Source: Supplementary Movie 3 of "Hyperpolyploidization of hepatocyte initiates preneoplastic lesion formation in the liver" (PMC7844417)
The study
The authors inject young mice with diethylnitrosamine (DEN), a liver carcinogen, or with saline, and examine hepatocyte nuclei, DNA content, cell division and early liver lesions.

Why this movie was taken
It is one of a set of examples used to classify how cultured hepatocytes behave around division. For these recordings, mice were injected at 15 days of age and hepatocytes were isolated at 25 days; filming began about 24 h after seeding on collagen. The files do not say whether this particular cell came from a DEN or a saline mouse; the text cites the movie when discussing DEN. Single panel, phase contrast, 20x/0.50 objective, no fluorescent marker. Cyan arrows mark the location of nuclei. Images were taken every 10 min; the printed clock appears to read days:hours:minutes, running from 0 to 1 day 10 h (34 h, 205 frames). No scale bar is visible in the frames seen.

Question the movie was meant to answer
What does the marked hepatocyte do during the recording, and how many cells and nuclei are there at the end?

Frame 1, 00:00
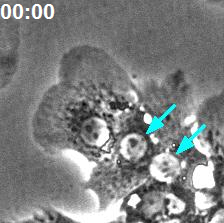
These are primary mouse hepatocytes in their second day on collagen, and the marked one appears to be binucleate: two arrowed nuclei lie in what looks like continuous granular cytoplasm, with no clear border between them. Phase contrast cannot prove they share one cell, nor can it measure their ploidy. Both are in interphase, since each is round with a sharp nuclear edge and dark nucleoli, and no condensed chromosomes are visible. The neighbouring hepatocyte shows one nucleus with two nucleoli, organelles packed around it, and a broad, thin lamella spread over the collagen. Bright refractile spots and seams between cells may be lipid droplets, canaliculus-like spaces or rounded edges.

In rodents, hepatocytes become binucleate around weaning, when some complete mitosis but fail cytokinesis. These cells were isolated at 25 days, within that period. If a binucleate cell re-enters the cycle, both nuclei usually enter mitosis together and their chromosomes can join one spindle; cleavage then gives two mononucleate daughters of higher ploidy, while failed cleavage keeps the cell binucleate. DEN, activated by hepatocyte cytochrome P450s, alkylates DNA and may alter these choices. The recording tests whether this cell stays quiescent, divides, fails to divide, or changes its nuclear number in some other way.

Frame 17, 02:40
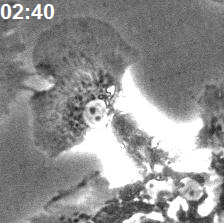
The binucleate hepatocyte is entering mitosis, and both nuclei go together. Over the first two hours they draw together until they nearly touch, probably moved by microtubule motors. By 02:10 both have mottled interiors and fading nucleoli, which fits prophase: chromatin condenses while Cdk1 shuts down rRNA transcription and nucleoli disassemble. At 02:20 both nuclear outlines are gone while the cell is still largely flat, so nuclear envelope breakdown is the likeliest reading and halo is not what hides them. This near-synchrony strengthens the case that they share one cytoplasm, and so the same cyclin B-Cdk1 activity.

The cell then pulls in its spread margins and thickens, giving intense phase halos along its flanks by 02:40. This fits mitotic rounding, as focal adhesions disassemble and cortical actomyosin stiffens, although no chromosomes or spindle are resolved. Detachment or death could also cause retraction, but nuclear breakdown before the retraction favours mitosis. The neighbour keeps its nucleus and sharp nucleoli and spreads further. A separately bounded hepatocyte on the other flank, which already holds two nuclei of its own, also stays in interphase, so the change is specific to the marked cell.

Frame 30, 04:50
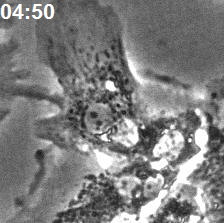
The binucleate hepatocyte has gone through mitosis, probably merging its two chromosome sets on one spindle, and then starts to cleave, but the cleft between its two halves closes again. It stays rounded from about 03:00 to 03:20, its halo hiding the interior, so metaphase, anaphase and the start of furrowing are not seen. By 03:30 cytoplasm is flattening at opposite ends, as expected when Cdk1 activity falls and adhesions reform.

At 04:10–04:20 a bright cleft separates two spreading masses, each with a nucleus: a lobed, elongated one in the mass farther from the neighbour and, by 04:20–04:30, a fainter one beside it. Their irregular outlines and many small dark spots fit envelopes resealing around decondensing chromatin as nucleoli reassemble. This recovery makes death or detachment unlikely. The round nucleus with its own nucleoli next to the near one is the neighbour's, present throughout.

The cleft is a thin line at 04:30, and dark cytoplasm spans it by 04:50. In another recording from this study, where division completes, a bright border stays between the daughters for at least three hours. Its loss here suggests that abscission failed and the furrow regressed, although daughters pressed tightly together could also hide their border. Two nuclei entered and two emerged, so pooling implies higher ploidy each, unmeasured here.

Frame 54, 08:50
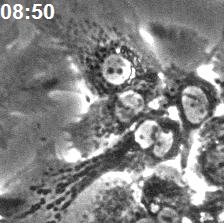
The two daughter nuclei are back in interphase and rebuilding. The nucleus farther from the neighbour is smooth and oval by about 06:50, with fewer, discrete dark nucleoli. The one beside the neighbour stays lobed and mottled until 07:30, then rounds up. This fits chromatin decondensing, nuclear import swelling the envelope and nucleoli coalescing as rRNA synthesis resumes. The lag may partly reflect overlying organelles. The nuclei move apart as the cytoplasm spreads, and bright, refractile material lies between them from about 07:00. It could mark part of a border, but it forms no continuous line, and the cleft seen just after mitosis does not return. One binucleate cell after failed abscission therefore remains likely, with two tightly apposed daughters the alternative.

The separate binucleate hepatocyte that was already present before the division stays in interphase, with its two nuclei in continuous dark cytoplasm and a clear nucleolus in each, so its nuclei are not products of this mitosis. They press together and overlap by 08:50, while its granules, probably mitochondria, line up along an elongating extension. Similar nuclear approach preceded the marked cell's mitosis, but visible nucleoli give no sign of entry yet.

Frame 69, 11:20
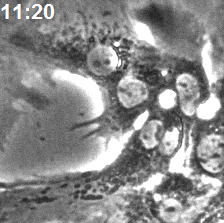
The two daughter nuclei remain in interphase while the hepatocytes pull together into a more compact group. The cytoplasm around the nucleus beside the neighbour loses its broad granular lamella between 09:20 and 10:30, leaving thin retraction fibres anchored to the collagen. A smooth, concave edge then spans the group, probably actomyosin pulling between remaining adhesions.

Irregular refractile patches between the two nuclei merge into one rounded body by 11:20, and others sit at neighbouring contacts. Their position fits bile-canaliculus-like lumens forming as hepatocytes repolarise, though trapped medium or vacuoles could look the same. A lumen between the nuclei would argue for two separate daughters, but no border runs on from the body on either side. The far nucleus becomes narrowed toward one end beside such bodies, probably squeezed by its crowded surroundings rather than dividing, since its nucleoli persist.

The nearby binucleate cell does not enter mitosis: its nuclei overlap until about 09:40, then ease apart with nucleoli intact. Nuclear approach alone is therefore a poor predictor of division.

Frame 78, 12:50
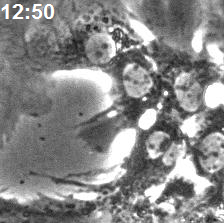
Both daughter nuclei remain in interphase, each with visible nucleoli. The large refractile body between them shrinks sharply by 11:40 and breaks into small bright droplets by 12:50. In other hepatocyte cultures, canaliculi contract and empty through pericanalicular actomyosin, but a vacuole or trapped fluid pocket could collapse the same way. Its loss leaves dark cytoplasm between the nuclei without a clear border, so a lumen on a daughter–daughter contact loses support and one binucleate cell remains likely. The far nucleus broadens to an oval as the body shrinks, which favours the idea that crowding was deforming it rather than division.

The group's free edge keeps remodelling. Along its lower border the cytoplasm withdraws, leaving thin retraction fibres by 12:20, while a thin, dark fan spreads over the collagen beside older fibres by 12:40, probably a new actin-driven lamella. The nearby binucleate cell keeps both nuclei and their nucleoli, one now squeezed against a widening intercellular gap, with no sign of mitosis.

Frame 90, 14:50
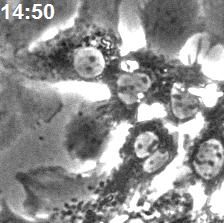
Contraction is now pulling the hepatocytes apart at their contacts, with both daughter nuclei still in interphase. From about 13:30 the refractile patches beside the nearby binucleate cell enlarge and merge into broad seams, and that cell's margins draw in with a ragged edge. This fits actomyosin tension overcoming weak junctions, and makes trapped fluid or rounded edges likelier than canaliculi at these contacts. Both its nuclei, the same two present before the marked cell divided, now sit within one visibly bounded cell, strengthening the binucleate reading. No such border appears between the two daughter nuclei, whose separation into two cells is still unproven.

Small droplets crowd the daughter nuclei: the one beside the neighbour is notched by 14:50, while the far one becomes wedge-shaped against a refractile body. Persistent nucleoli favour deformation over mitosis.

The thin fan spreads until about 14:30, then darkens and compacts, probably as adhesions release; another lamella opens along the older fibres. The neighbour also withdraws its broad lamella into a tapered shape.

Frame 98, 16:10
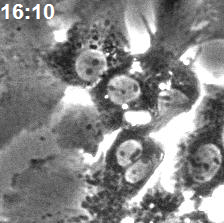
The hepatocytes keep separating along some contacts while others hold, and both nuclei from the earlier division stay in interphase. Around 15:20–15:30 the refractile seam beside the far nucleus opens into a wide channel, and the cell edge there becomes smooth and convex, as expected when a junction releases and cortical tension rounds the freed margin. The far nucleus is drawn into a triangle by 16:00, with fine streaks across the thin cytoplasm below it, perhaps actin bundles pulling on it.

The nucleus beside the neighbour relaxes from notched to a smooth oval as droplets leave its border, supporting reversible deformation. No gap opens between the two nuclei despite this tension: strong adhesion between two daughters or one binucleate cell would both fit.

The refractile body between this pair and the nearby binucleate cell becomes compact and smooth and stays closed, which fits a sealed canaliculus-like lumen better than the open seams do, though a vacuole remains possible. The nearby cell keeps both nuclei and nucleoli.

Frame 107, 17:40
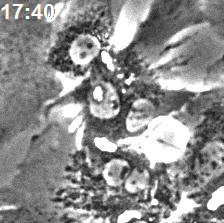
The two nuclei from the division stay in interphase and move closer together through continuous dark cytoplasm. With no cleft or full border between them, a single binucleate cell after failed or reversed cytokinesis now looks likelier than two daughters, though a tight, flat junction could still be invisible.

Over the nucleus beside the neighbour, a refractile speck at 16:20 grows, is joined by others, and becomes one large body by 17:20. This is probably vacuoles or lipid droplets coalescing above or indenting the nucleus, since the nuclear outline survives and nucleoli remain visible; phase contrast cannot place it inside. The far nucleus relaxes from a triangle to an oval as its convex cell margin flattens and spreads.

Contacts also re-form: the open channel beside that cell becomes a rounded, mostly enclosed pocket by 17:40, so that separation was reversible. The pocket's narrow tip now reaches the compact refractile body, weakening my sealed-lumen reading. On the opposite side, the adjacent lamella retracts, leaving tapered strands. The nearby binucleate cell keeps both nuclei.

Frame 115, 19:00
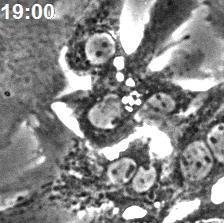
The two nuclei from the division stay in interphase and move apart again, so their earlier approach is weaker evidence for one binucleate cell. The refractile bodies over the nucleus beside the neighbour enlarge and flatten it by 18:10, then shrink or shift off it by 18:30. The nucleus then re-expands into a lobed oval with a nucleolus still visible, which fits vacuoles or lipid droplets pressing from outside.

By 19:00 rounded droplets form a chain from the neighbour's contact to a cluster between the two nuclei. They could be a beaded canaliculus along a daughter-daughter border, or vesicles gathered in shared cytoplasm; no continuous membrane settles it.

The large pocket rounds up until 18:30, then collapses into a curved cleft joined to the formerly compact body, so both look like connected intercellular space. The nearby binucleate cell pushes dark cytoplasm into that space, probably by protrusion as contacts re-form, while the far nucleus regains an oval shape as the pocket shrinks.

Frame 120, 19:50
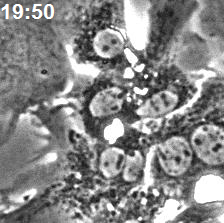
The hepatocytes are closing the space between them and packing back together, while both nuclei from the division stay in interphase. The curved cleft narrows as the nearby binucleate cell's dark protrusion meets the dividing pair's cytoplasm. By 19:30 one compact refractile body remains there, and the outer gap beside the far nucleus has become a thin seam. Protrusion followed by adhesion zippering is the likely cause. A pocket cut off this way could become a canaliculus-like lumen, so my "connected space" reading no longer holds for it, though a seal is unproven.

The nucleus beside the neighbour rounds from a lobed outline to a smooth oval, and two nucleoli become clear by 19:30, probably because overlying vesicles have moved away. The far nucleus tapers toward it, again suggesting deformation in crowded cytoplasm. The droplets between them thin into smaller bodies without revealing a continuous border, so two daughters or one binucleate cell remain possible. The nearby cell's two nuclei stay pressed together, one now narrowed.

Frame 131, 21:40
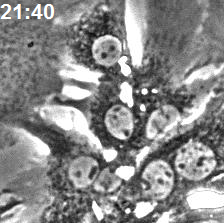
The contacts that were zippering shut reopen between the dividing pair and the nearby binucleate cell, while both nuclei from the division stay in interphase. The compact refractile body shrinks from 20:10, and a slit opens beside it until, at 21:00, one cleft runs from it to the outer seam. It was therefore probably an intercellular pocket, not a sealed lumen. The cleft breaks up again by 21:40, consistent with contraction and re-adhesion alternating within an hour.

At its widest, the cleft runs past both nuclei along one smooth cytoplasmic edge, with no notch between them. This modestly favours a single binucleate cell, though two tightly joined daughters could share such an edge.

On the opposite side, the pair's lamella draws back into strands with widening gaps, probably actomyosin pulling against remaining adhesions. The far nucleus loses its taper, then flattens beside the cleft. The nearby binucleate cell closes its seam with another hepatocyte, while a refractile body grows against its smaller nucleus.

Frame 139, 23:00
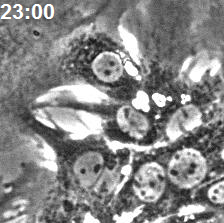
Contraction keeps pulling the dividing pair away from its surroundings, and both its nuclei remain in interphase. By 22:20 the broken cleft on the nearby binucleate cell's side rejoins beneath both nuclei. That cell's closed seam with the next hepatocyte also reopens, so neither closure lasted.

On the pair's free side, the strands tying its cytoplasm to the spread margin thin and two gaps merge, leaving one long dark tether, probably as weaker adhesions fail and the rest carry the load. The nucleus beside the neighbour turns from lying across this axis to along it by 22:20, then tilts and becomes creased with a scalloped edge by 23:00. Dark nucleolar material persists, so deformation is likelier than prophase.

The refractile droplets enlarge and extend past the far nucleus, forming a row alongside both nuclei rather than a partition between them. This weakens my idea of a daughter–daughter canaliculus and modestly favours one binucleate cell, though a flat junction remains possible.

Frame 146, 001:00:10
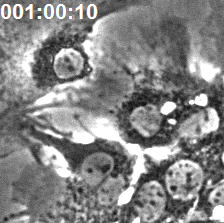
The neighbour breaks its contact with the dividing pair, while the pair's two nuclei stay together in continuous dark granular cytoplasm. From 23:20 the neighbour draws into a compact, haloed body, and by 23:50 a gap has opened; the refractile chain along that contact is lost, so it probably lay in or beside the intercellular space. The pair's long dark tether thins from 23:50, and by 24:10 thin, pale cytoplasm fans across the vacated area. This is probably a new lamella on freed collagen, though which cell makes it is unclear.

The nucleus beside the former contact loses its crease, becoming a smooth oval with discrete nucleoli by 23:40, which supports deformation. It then rounds up, and its nucleoli are fainter at 24:10; refocusing or shape change is likelier than prophase on this evidence.

Droplets between the two nuclei shrink and merge but stay with the pair, and no cleft opens there while surrounding seams widen. One binucleate cell is modestly favoured, still unproven.

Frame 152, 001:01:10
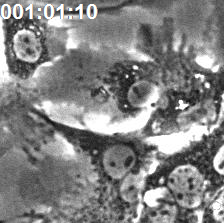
The nucleus beside the former contact is being pulled through a constriction as its side of the pair moves away from the far nucleus. The thin cytoplasm spreads toward the neighbour into a broad lamella, probably supplying traction. The nucleus buds at 24:30, is deeply notched by 24:40 and dumbbell-shaped at 24:50. One lobe then rounds up toward the lamella while the other thins toward the far nucleus. With no mitotic rounding or condensed chromosomes, and a nucleolus visible in the round lobe, this is interphase deformation, not a second mitosis.

By 25:10 a bright cleft reaches in from the free edge past the round nucleus, with a small pale body across it. The nucleus may have squeezed through whole, or left a fragment behind (amitotic scission); phase contrast cannot show whether that body holds DNA.

The cleft cuts the pair only partway: granular cytoplasm still spans beyond its tip, so the two sides stay connected. It could be an indentation tearing into one shared cytoplasm, or a hidden daughter border or persistent bridge starting to open, and these cannot be told apart yet. The far nucleus blurs, but keeps its outline.

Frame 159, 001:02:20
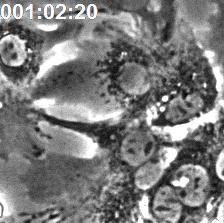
The cleft in the pair closes again while both nuclei stay in interphase. It withdraws from its tip: it is a wedge by 25:30, a small pocket by 26:00, and a cluster of droplets beside the far nucleus by 26:20. Pale granular cytoplasm then spans the nuclei, probably by lamellar spreading and re-adhesion. One binucleate cell healing an indentation fits this simply, since the two sides were still joined beyond the cleft; two cells re-sealing their contact remains possible.

The round nucleus stays whole and broadens as its side spreads, though its nucleoli are faint, perhaps from focus. The small pale body across the cleft is no longer distinguishable by 25:30, leaving nuclear scission unsupported. The far nucleus shortens from its flattened shape but is notched into two lobes, with dark nucleolar material still visible; droplets may be indenting it, and phase contrast cannot exclude two overlapping nuclei. The nearby binucleate cell meets the pair's lower edge and keeps both nuclei.

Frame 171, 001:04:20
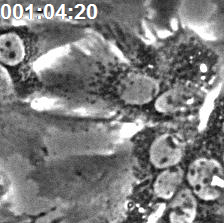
The pair re-seals against the nearby binucleate cell, and its two interphase nuclei are brought almost into contact. The broad cleft beneath the far nucleus thins to a broken seam by 27:20 and survives mainly at the outer end by 28:20, probably through spreading and renewed adhesion. The droplets beside that nucleus also disperse. It blurs under granular cytoplasm around 27:20–27:40, then re-emerges as one tapered oval, making a reversibly indented nucleus likelier than two overlapping ones. The other nucleus stays whole and turns into a transverse oval. No cleft separates them, so late separation loses further support, but a tight junction between daughters remains possible.

On the free side, the thin lamella withdraws into strands with widening gaps after 27:40, as contraction pulls against remaining adhesions. The nearby binucleate cell closes its gap beside the smaller nucleus, while its long, dark extension thins and a bright wedge opens at its base by 28:00, suggesting retraction. Its two nuclei keep their nucleoli.

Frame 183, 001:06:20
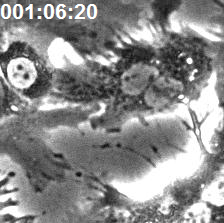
The nearby binucleate cell enters mitosis, and its contact with the pair fails as it rounds up, so last interval's re-seal was temporary. The seam reopens slowly from 28:40. In that cell, both nuclei still have nucleoli at 29:00; by 29:30 the larger is mottled, and by 29:40 it is dark with its outline dissolving while the smaller is bright and has lost its nucleolus. At 29:50 neither outline remains, although the cell is still flat and the next hepatocyte's nuclei beside it stay sharp. Near-synchronous nuclear envelope breakdown is the likeliest reading, repeating what the marked cell did at 02:10–02:20. Between 30:00 and 30:20 the cell then recoils, baring collagen with adhesion remnants and leaving branched tethers to the pair. These fit retraction fibres drawn out as a mitotic cell releases its adhesions. Chromosomes are not resolved, but injury alone would not make both nuclei dissolve first.

The pair stays together through this recoil. Its nuclei press together by 29:00 and overlap by 30:20, with no cleft between them as the wide gap opens past both. This again favours one binucleate cell, though a strong daughter junction could also hold. The pair's nuclei look mottled with faint nucleoli, but unlike the nearby cell's they keep their outlines, so they remain in interphase.

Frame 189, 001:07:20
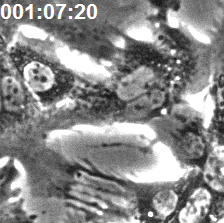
The nearby cell finishes its mitosis and spreads back into the gap, while the pair's two nuclei remain in interphase. At 30:50, about an hour after its nuclei dissolved, two small new nuclei stand where none was distinguishable between 30:00 and 30:40. One is mottled and lies in a compact, dark-rimmed mass at the end of the former tethers; the other is farther from the pair, beside the next hepatocyte's two nuclei, which can be followed throughout and are therefore not the source. Small, mottled new nuclei in recovering cytoplasm match the marked cell at 04:10–04:30, and fit envelopes reforming around decondensing chromatin. A bright seam still lies between the two halves at 31:20, so cleavage has at least begun; its completion cannot be judged.

The branched tethers become a sheet of cytoplasm by 30:50, probably because retraction fibres guide respreading. Dark lamellae also advance along the opposite margin, leaving a smaller collagen clearing, and the neighbour moves toward the pair.

The pair's nuclei change from overlapping to flattened against each other, with a thin dark seam between them from about 30:50. The seam is confined to their interface, so it is probably apposed nuclear envelopes, though a cell border is possible. Sharper nucleoli by 31:00 weaken any case for renewed prophase there. With no cleft opening, one binucleate cell stays favoured.

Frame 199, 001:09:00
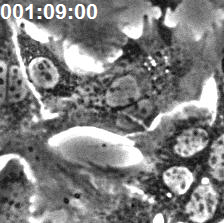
The pair's two apposed nuclei remain in interphase, but the far one now looks divided into two lobes. A thin bright line crosses it from about 32:10, and by 32:40 a lobe lies on each side, while the dark seam still separates it from the other nucleus. By 33:00 the line reaches a kink in the outer intercellular seam. This could be a nuclear crease under tension, a membrane edge lying over the nucleus, or a border emerging between two nuclei. Its link to the seam favours a membrane edge or border, so my single-nucleus reading is less secure; nuclear splitting is unproven.

The nearby cell, fresh from its own mitosis, rebuilds both nuclei. They enlarge and brighten from mottled discs into clear ovals with many small dark nucleoli, as expected when chromatin decondenses and nucleolar bodies form before coalescing. The bright seam between its two halves has given way to dark granular cytoplasm by 31:40, and no lasting border replaces it by 33:00. That resembles the marked cell's early recovery, so abscission may be failing here too, though a tight daughter border could be hidden. Its contact with the pair sharpens into a bright seam from 31:50 to 32:10, probably as cortical tension separates their edges.

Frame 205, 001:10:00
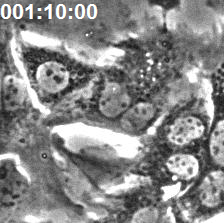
The recording ends with two apposed interphase nuclei in the pair, and the far one is probably a single nucleus. The line across it retracts from 33:10 and is gone by about 33:30, leaving one oval outline with a faint internal crease. It was therefore probably a membrane edge lying over the nucleus, so last interval's doubt about splitting or a third nucleus weakens. Nucleoli sharpen in both nuclei, arguing against renewed prophase.

The seam with the nearby hepatocyte narrows to a slender remnant by 34:00, probably through spreading and re-adhesion. That cell's two new nuclei move closer within continuous dark granular cytoplasm and keep many small nucleoli, so it too may be ending its mitosis binucleate. About three hours after its rounding is too short to call the outcome, and a flat daughter border could be hidden.

The marked cell thus appears to have entered mitosis binucleate, cleaved partway, and ended as one binucleate cell after failed abscission, though two tightly joined mononucleate daughters cannot be strictly excluded. The nearby binucleate cell is a separate cell that was present before that division, so the division yielded two nuclei, not four. Ploidy is unmeasured.

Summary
Binucleate hepatocytes share one cytoplasm, so both nuclei can respond to the same mitotic signals. The marked cell's nuclei converged, became mottled by 02:10 and lost their outlines together at 02:20. The cell then retracted and rounded (02:40–03:20), which fits one synchronous mitosis, although halo hid the spindle. At 04:10–04:20 a bright cleft separated two spreading masses, each soon showing a nucleus, but dark cytoplasm spanned it by 04:50. Smooth outlines and nucleoli returned by about 07:30–08:50, and both nuclei stayed in interphase to 34:00.

Afterwards, mechanics dominated. Hepatocytes spread, pulled apart and re-adhered, probably as actomyosin tension competed with adhesion, while nuclei bent and recovered. A cleft cut partway between the nuclei at 25:00–25:10, then closed by 26:20. A second, nearby binucleate hepatocyte entered mitosis late: both its nuclei dissolved at 29:40–29:50, it recoiled from the pair by 30:20, and two new nuclei appeared by 30:50. The pair held together throughout and ended with its nuclei pressed together.

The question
The marked cell starts binucleate (00:00), enters mitosis (02:10–02:20), begins to cleave (04:10) and loses the cleft by 04:50. It leaves two interphase nuclei (34:00), most likely in one cell. The authors' own legend for this movie likewise calls it abscission failure ending in one binucleate hepatocyte. In their recordings of complete division, a bright border stays visible between daughters for hours; here none lasted. That is not proof on its own, because the neighbour, clearly another cell, also touched the pair for hours with little visible border. But the neighbour eventually parted (23:50), and the two nuclei never did.

The nearby binucleate cell predates the division, so the mitosis gave two nuclei, not four. Ploidy and any DEN effect cannot be judged.

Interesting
First, the cell seems to have furrowed and then regressed. In normal weaning-age binucleation, hepatocytes are reported not to form a contractile ring at all (PMC3485502), so a late failure would be a different route. I am fairly confident the cleft opened and closed, less so of the cause: a lagging chromosome, a persistent bridge or weak anchoring of the furrow. Membrane, tubulin, midbody and histone markers, with photobleaching of a large cytoplasmic probe, would separate these.

Second, two binucleate neighbours each took both nuclei into mitosis nearly together, about 27 h apart, and neither showed a lasting border afterwards. The second was followed for only about three hours, so its outcome is open; longer filming and DNA content per nucleus would show whether both sets pooled on one spindle.

Third, interphase nuclei deformed strongly and recovered, including one dumbbell shape at 24:50. I am confident of the deformation, less so of traction as its cause or of DNA remaining intact. Histone and lamin reporters, with traction imaging and myosin inhibition, would test this and reveal any lost fragment.

